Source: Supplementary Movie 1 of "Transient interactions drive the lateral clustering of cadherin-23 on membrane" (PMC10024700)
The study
The authors ask what kind of interactions between cadherin-23 (Cdh23) molecules act in solution and side by side on a membrane, and what these do for cell-cell adhesion. Cdh23 is a long, non-classical cadherin with 27 extracellular (EC) domains. They use purified protein, artificial lipid vesicles and cultured cells.

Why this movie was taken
It belongs to the test-tube part of the work, on the behaviour of purified protein in solution. There are no cells or membranes. The protein is the extracellular region, Cdh23 EC1-27, made in ExpiCHO cells and tagged with eGFP at its C-terminus, so green shows where the protein is and brighter green means more of it in the light path. It is a single-panel wide view from a fluorescence microscope; the assays used a homemade chamber and a Leica DMi8 with a 40× objective. The exact protein and salt concentrations, frame interval and scale of this movie are not given, and no clock or scale bar is visible in the frames supplied.

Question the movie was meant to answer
How do the protein-rich green bodies behave over time, and what does this say about their physical state?

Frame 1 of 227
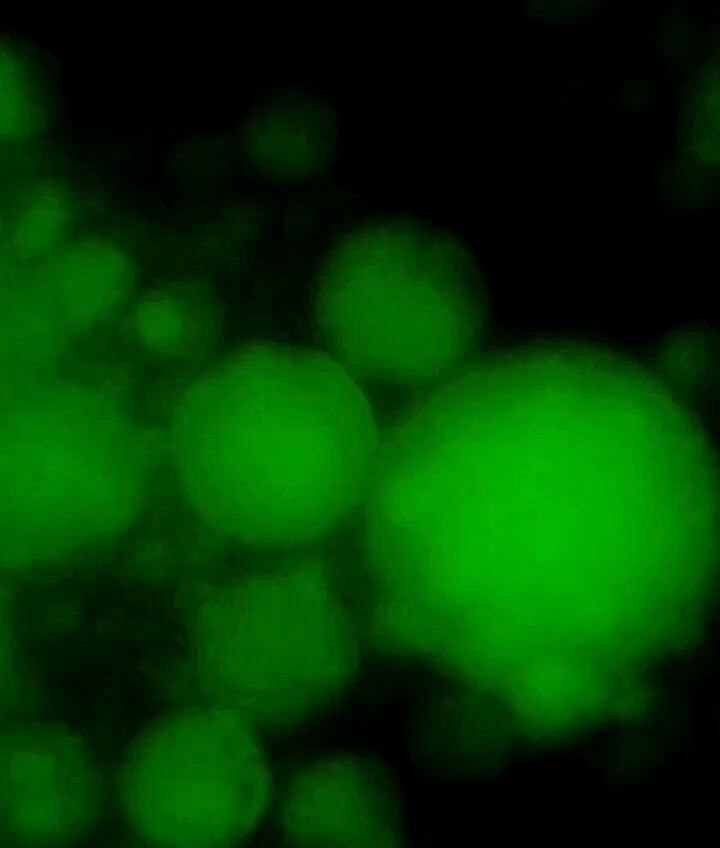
Purified Cdh23 ectodomains have already gathered into dense bodies surrounded by a much dimmer solution, so the protein is split into a rich and a poor phase before the movie begins. Each molecule is a long chain of 27 EC repeats, and in cadherins generally calcium bound between repeats stiffens the chain (PMC5120219). In tissues Cdh23 is membrane-anchored and binds through its tip: to Cdh23 on the opposing cell at epithelial junctions (PMC7317872), and in hair cells to protocadherin-15 on the adjacent stereocilium of the same hair bundle (PMC3337639). Here, without membrane or cytoplasmic tail, only contacts between ectodomains, perhaps many weak lateral ones, are likely to hold the molecules together; the eGFP reports where they concentrate.

Most bodies are smoothly rounded across a wide range of sizes, as expected if surface tension minimises the area of a fluid. The largest is brightest, probably because widefield light sums through its greater thickness rather than because its protein is denser. Small bodies lie against its lower edge, and a neighbour looks more angular; these could be droplets touching, partly merged, or merely overlapping at different depths.

Roundness alone does not prove liquidity, since a gelled droplet can keep its shape. The test is whether touching bodies fuse and relax into one sphere, or stick together as lumpy clusters.

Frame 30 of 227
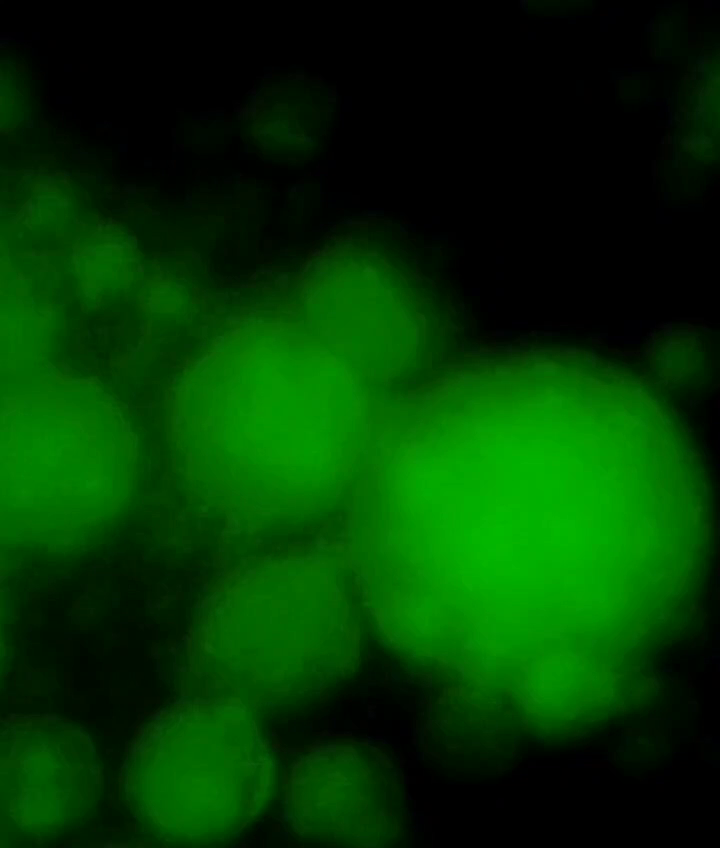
Two Cdh23 droplets converge and probably begin to fuse. The mid-sized droplet beside the largest one and its upper neighbour barely move for about 20 frames, then approach at increasing speed. The dim gap between them starts to fill at about frame 23, and by about frame 28 a continuous band of protein signal links their centres. The surrounding droplets drift much less, while these two each move toward the other, so chamber flow alone is unlikely to carry them. A newly opened liquid neck, through which surface tension pulls both partners together, would do this.

It is not yet proof of fusion. Each still has its own outline, with a notch between them, and both have blurred while droplets lower down stay fairly crisp. They may have shifted in depth, so one could simply lie over the other. The upper one's apparent shrinkage could be defocus, or protein passing into its larger partner, as the higher pressure inside a smaller droplet would drive.

The angular body looks somewhat rounder, which fits slow relaxation under surface tension, or rotation or defocus. The small bodies against the largest droplet remain distinct, so they either lie at another depth or merge slowly.

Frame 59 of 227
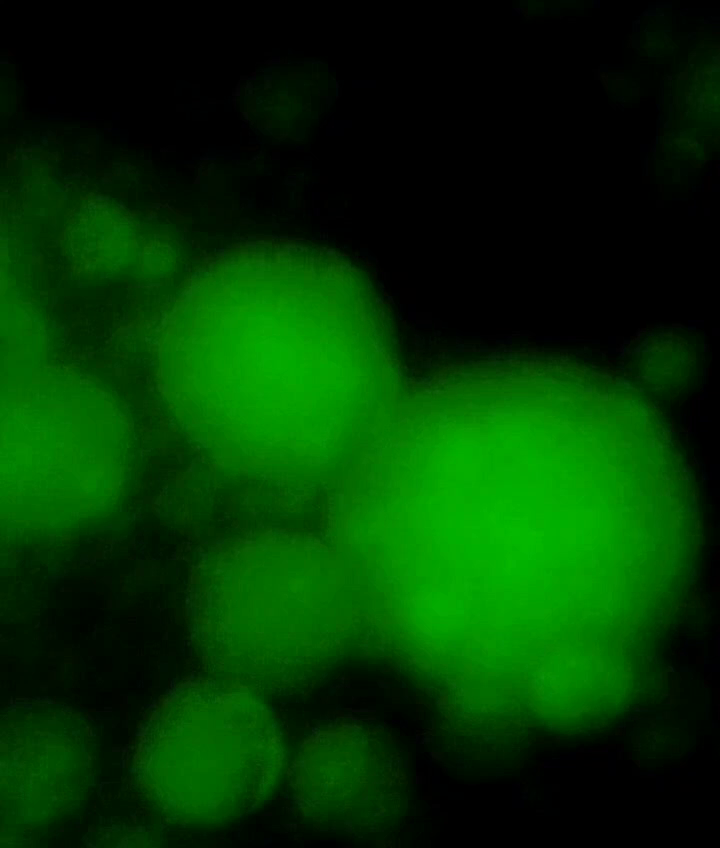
The two Cdh23 droplets complete their fusion, the best evidence so far that the dense phase flows. Within about five frames the notch between them vanishes, leaving one body with a shoulder where the smaller partner entered. Over the next five to ten frames surface tension draws that shoulder in, and the body then stays nearly round with a slightly flattened side. The product is wider and brighter than either parent, it regains a crisp edge, and the smaller outline never reappears, so simple overlap in depth, which I left open earlier, is now unlikely.

To flow like this, ectodomains must let go of neighbours and bind new ones, so the contacts that hold the phase together are probably weak and short-lived. They are then probably not mainly tip-to-tip pairs: in other work the two-domain tip dimer of Cdh23 dissociates very slowly, at about 8 × 10⁻⁴ per second (PMC7317872). Without a time scale, viscosity cannot be estimated.

Contact alone does not guarantee immediate fusion: the merged droplet appears to meet the largest one, yet a notch persists. The formerly angular droplet is rounder and its gap to the largest has closed. Both contacts could still be overlap at different depths.

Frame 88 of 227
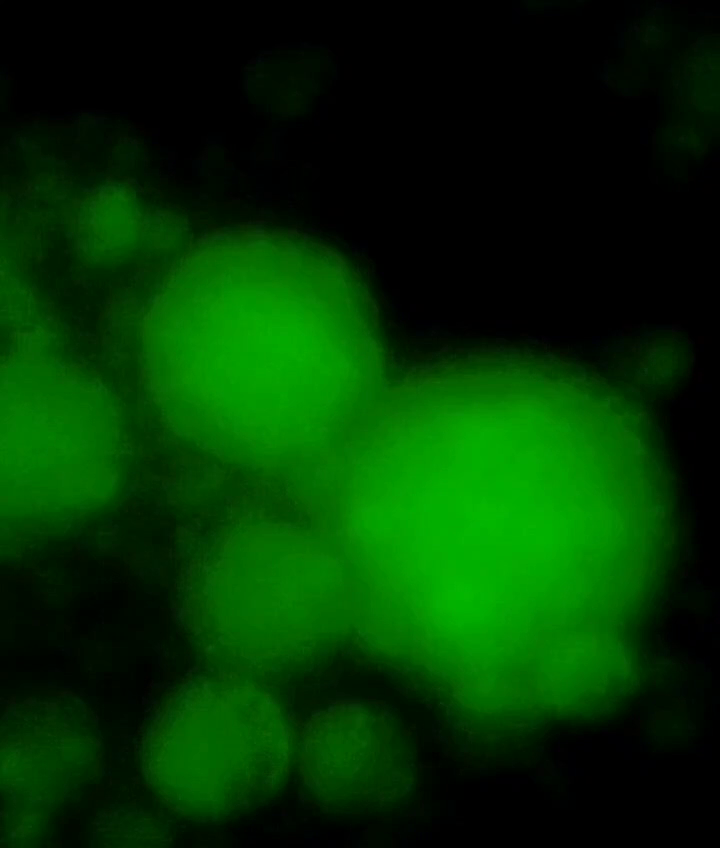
The dense Cdh23 phase gains no clear new fusion here. The product of the earlier merger stays one nearly round droplet, as a relaxed fluid should. It and the largest droplet drift together, their notch open throughout, although the earlier notch closed within about five frames. Probably they lie at different depths, or a thin film of dilute solution still separates their surfaces; slow, gel-like interfaces are a less likely alternative given the first fusion.

The droplets are also stacked in depth. The bright patch over the largest one shifts toward its middle while the large droplet drifts the opposite way, so the patch is probably a small droplet above or below it, adding fluorescence, rather than denser protein inside. The two lower droplets share that opposing sideways motion, as expected if flow differs with depth.

The small droplet on the largest one's lower edge loses its sharp boundary but still bulges outward. That could be early merging, but defocus explains it equally well.

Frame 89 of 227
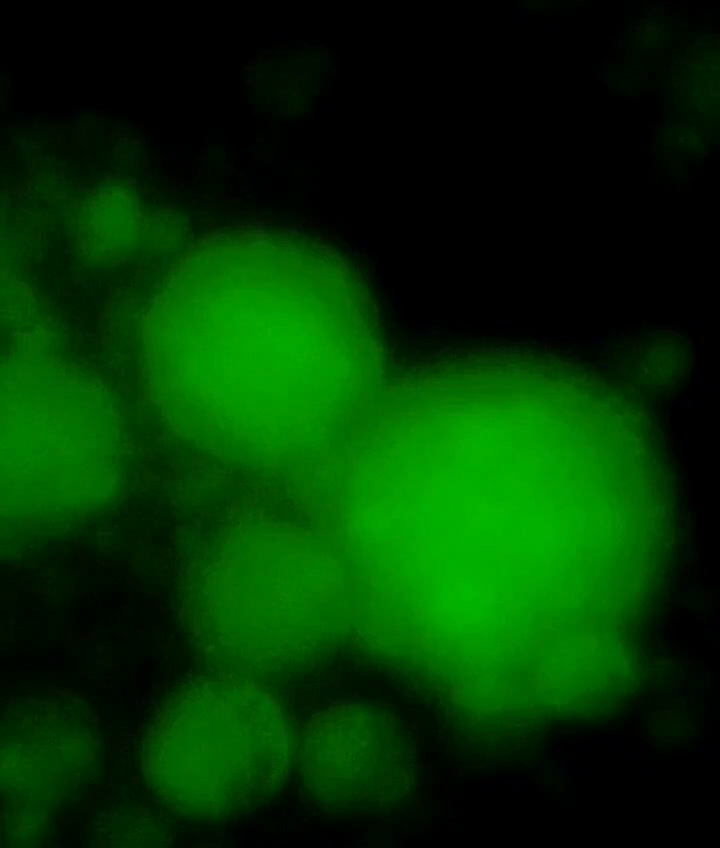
The Cdh23 droplets do not visibly change over this single frame step: the merged droplet keeps its nearly round outline, the notch between it and the largest droplet stays open, and the small droplets along the largest one's lower edge still bulge outward. The slight differences in brightness and edge sharpness are no larger than the flicker between neighbouring frames, so they are not evidence of protein moving between the phases.

One step is too short to weigh against the earlier fusion, which itself took several frames to close its notch and several more to round up. The stillness therefore fits a liquid droplet already relaxed to its lowest surface area, but a droplet that had since stiffened would look the same. Whether the persistent notch reflects separation in depth, a film of dilute solution or slow coalescence remains open.

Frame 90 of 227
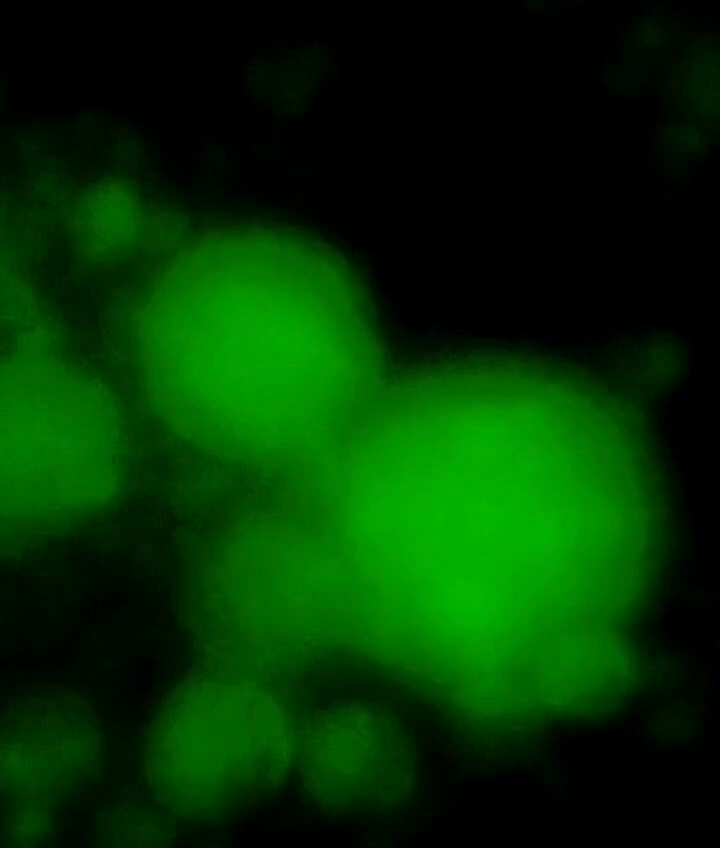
The largest Cdh23 droplet appears to begin fusing with the formerly angular droplet beside it. In one frame step the boundary between them dissolves into a broad bridge, and the sharp notch below opens into a smooth concave curve. The smaller droplet dims and loses its rounded outline, as if its protein is being drawn into the larger body, while the largest droplet's far edge shifts toward it, as expected when surface tension pulls two fluids together. Defocus or motion could explain the blur, but less easily the broad bridge.

The pair had looked in contact since about frame 59, so the wait was probably for a thin film of dilute solution to drain and break, or for the droplets to meet in depth; once joined, the protein flows quickly. That weakens the idea of stiffened droplets. The earlier merged droplet and the small ones on the lower edge remain distinct. Later rounding, without the smaller outline returning, would confirm fusion.

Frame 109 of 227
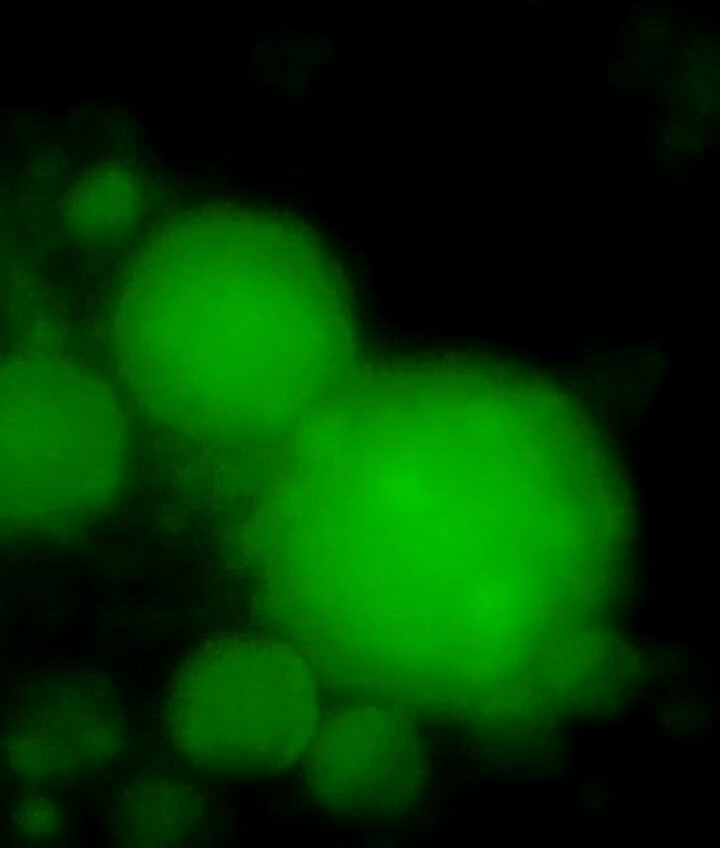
The largest Cdh23 droplet completes its fusion with the formerly angular neighbour, confirming a second coalescence. Within about six frames, the neighbour's outline disappears and the concave bridge fills out to a convex edge. Later frames bring only slight smoothing, and the smaller outline does not return. The product is broader and nearly round, as expected when surface tension drives flow while ectodomains exchange weak contacts.

A nearby lower droplet moves toward the space the absorbed droplet left, probably carried by dilute solution drawn in behind it. It now meets or overlaps its own neighbour, but both keep their outlines.

The product is not perfectly smooth: its side facing the absorbed droplet is slightly ragged, and small bodies still bulge from its lower edge. A second bright patch emerges within it, perhaps a small droplet above or below, though incomplete mixing is possible. The earlier merged droplet still keeps its notch, so contact in projection does not guarantee fusion.

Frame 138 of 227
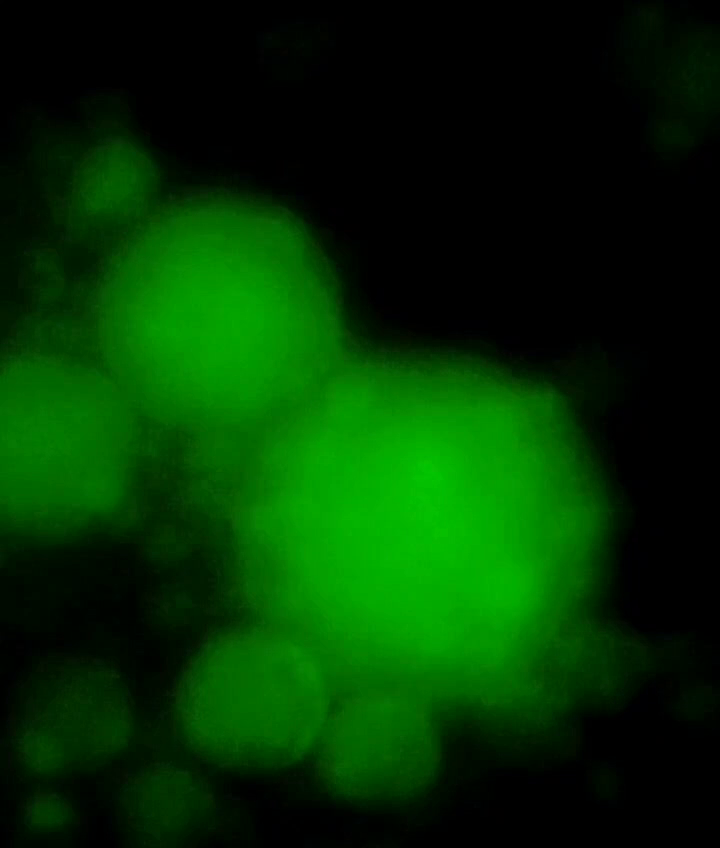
The dense Cdh23 phase gains no clear new fusion here; the droplets mainly shear past one another. The largest droplet and the earlier merged one drift together, their notch still open, while the lower pair, the droplet beside the merged one and the small one above it shift the opposite way. The gaps around the merged droplet close, but the outlines persist, so this is probably overlap between droplets carried by different flow at different depths.

Both bright patches over the largest droplet travel with the opposing group, staying distinct rather than spreading. This makes incomplete mixing, which I left open earlier, less likely, and small droplets above or below more likely.

The second fusion product keeps its compact shape, and its ragged side becomes somewhat smoother, consistent with relaxation but also with defocus. A slight corner on its far side and the fading bodies at its lower edge show that it is not a perfect sphere in projection; overlapping or attached small droplets could explain this.

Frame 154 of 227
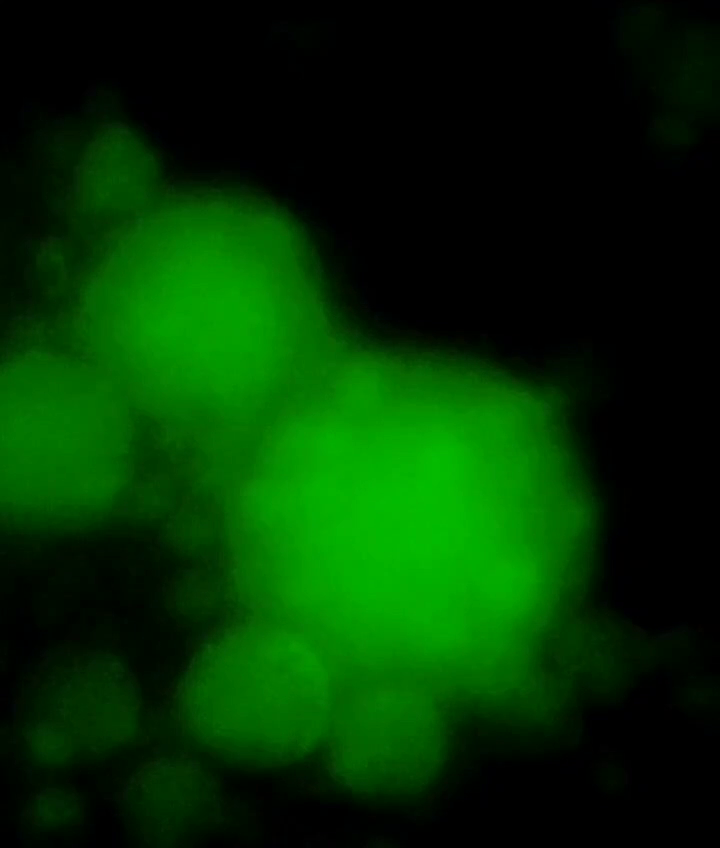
The dense Cdh23 phase gains no clear new fusion here; its droplets keep their identities while the dilute solution carries them past one another. The largest and earlier merged droplets continue their shared drift, and their notch persists. The lower droplets edge slightly the opposite way, still with separate outlines.

This shear helps explain part of the largest droplet's imperfect shape. Its slight corner lags as the main edge recedes, so it probably belongs to a small droplet above or below rather than to a stiff, unrelaxed surface. The small point emerging on its far side instead travels with the edge, so it could be a small droplet attached there, or one carried along at another depth. A small body beside the notch also becomes more distinct and shifts against the drift.

The upper bright patch softens into the general glow while the lower one stays visible. The upper droplet may be merging and its protein dispersing, but a change in focus is at least as likely.

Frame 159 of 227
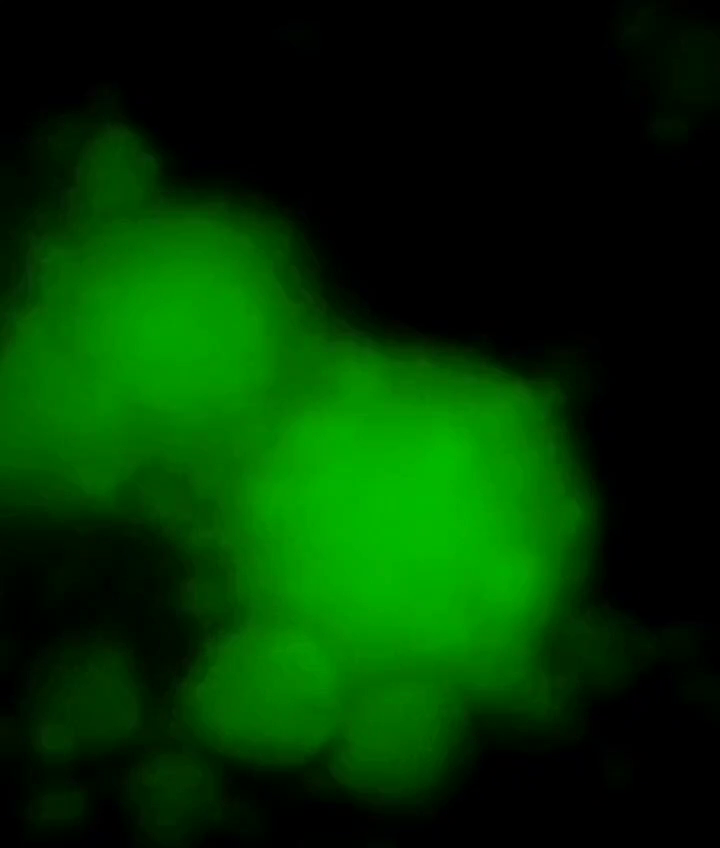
The earlier merged Cdh23 droplet appears to begin a third fusion, with the droplet beside it, on the side away from the largest. Within about three frames the boundary between them softens into a broad bridge, and the smaller droplet's rounded top disappears into one continuous slope. The two move toward each other: the merged droplet's bright centre and far edge shift toward its partner, while the smaller one's lower edge is drawn up. This is expected if a liquid neck has opened and surface tension is pulling the two together.

Shear was already bringing this pair into overlap, and defocus also softens the lower droplets, so overlap remains possible until a single outline rounds up. The merged droplet's bright core moves away from the largest one, leaving a wider, dimmer zone between them. Their long contact therefore looks more like separation in depth or a persistent film than a slow merger.

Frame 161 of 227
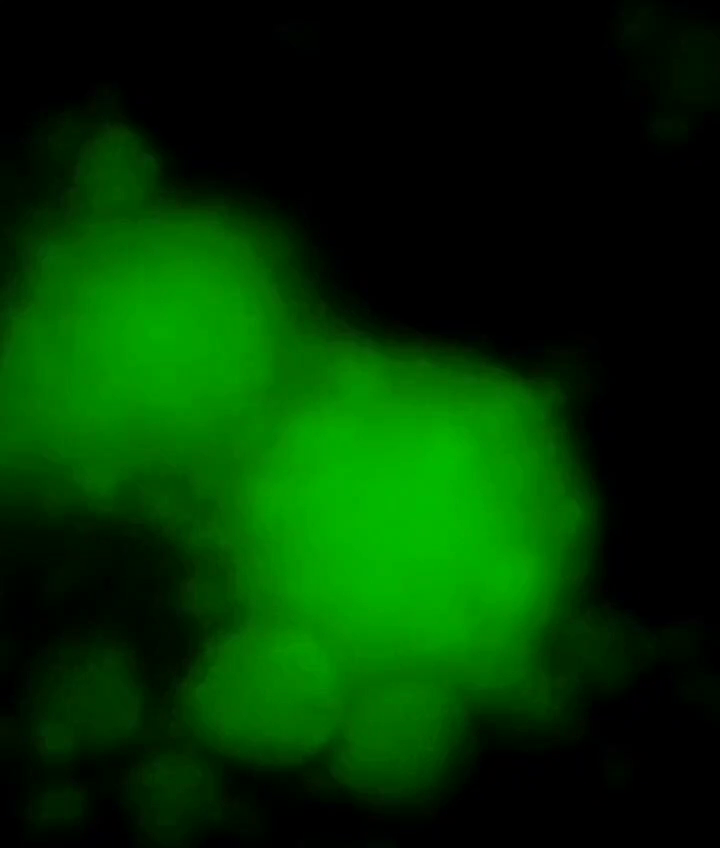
The third Cdh23 fusion continues, with the earlier merged droplet and its partner now rounding toward a single body. Over these two frames the remaining step between them fills in. The bright core spreads and shifts toward the former partner, while the joint body's lower edge draws upward, as expected when surface tension pulls protein from both droplets into a more compact shape. The largest droplet and those below it hardly move or lose sharpness, so shear or a general change of focus, which I left open at frame 159, is now a less likely explanation. The partner extends to the edge of the view, so its full outline cannot be checked.

The largest droplet is not dragged along and the dim zone beside it persists, which suggests no liquid neck joins it to this pair. A small body at the receding lower edge stays in place and becomes more exposed, so it is probably a separate droplet at another depth.

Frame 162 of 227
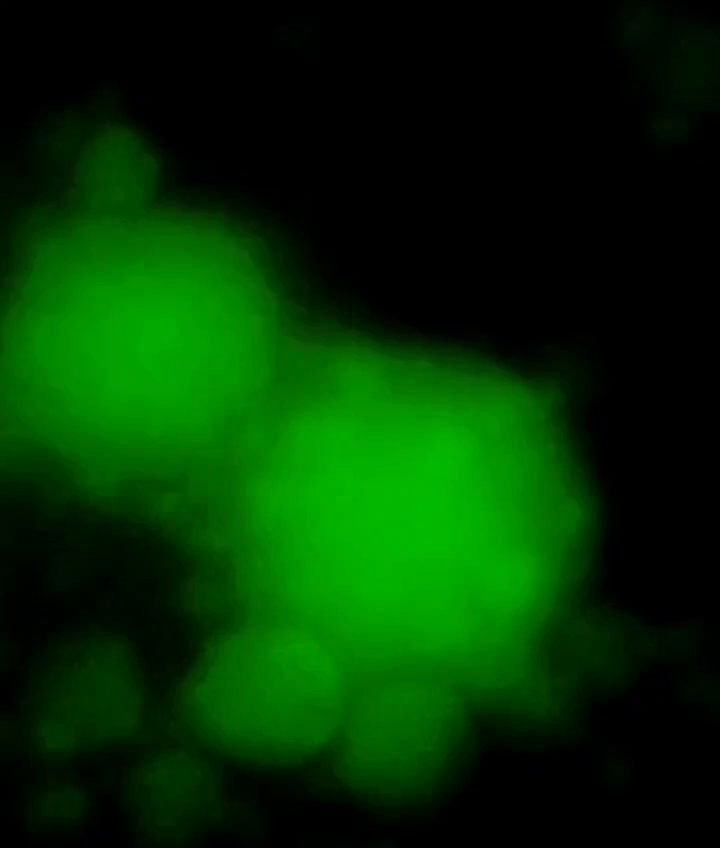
The third Cdh23 fusion largely finishes rounding up, which makes liquid coalescence much more likely than overlap. In a single frame step the joint droplet goes from a lopsided body to one nearly round outline. Its lower edge on the former partner's side draws up, its far upper shoulder pulls in, and the side above the partner fills out. The bright core shifts to the middle of the new outline and brightens slightly, probably because the more compact droplet is thicker along the light path. Most of the outline now lies within view, easing the earlier doubt about the partner's edge.

From first bridge to rounding takes roughly six frames, similar to the second fusion, so the dense phase shows no obvious stiffening: ectodomain contacts probably still exchange readily. The largest droplet does not respond, and the small bodies above and below the new droplet stay in place, again suggesting that they are not joined to it.

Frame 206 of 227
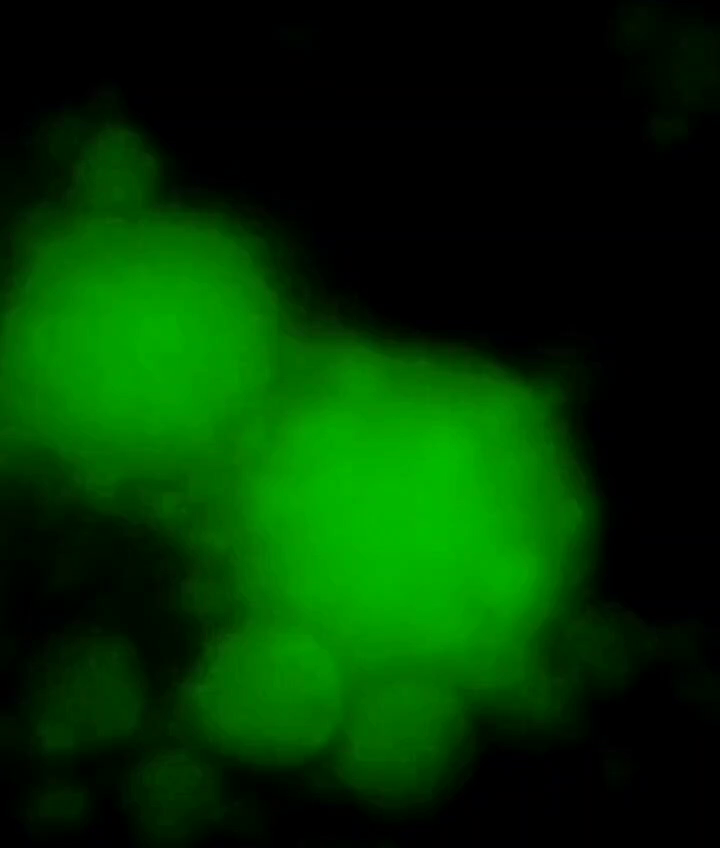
The Cdh23 droplets do not change over these 44 frames because the movie holds one image. The third fusion product, its dim zone beside the largest droplet and the small droplets along the lower edge all stay exactly in place. Even the slight drift and flicker present through the earlier frames are gone, including from the faint bodies in the dilute solution, and what remains is only compression noise.

The stillness therefore says nothing about the dense phase: it shows neither hardening into a gel nor an end to chamber flow, and it cannot confirm that the third product stays round. That droplet is last seen live at about frame 162, nearly round and with its former partner's outline gone. The evidence for liquid behaviour remains the three earlier mergers.

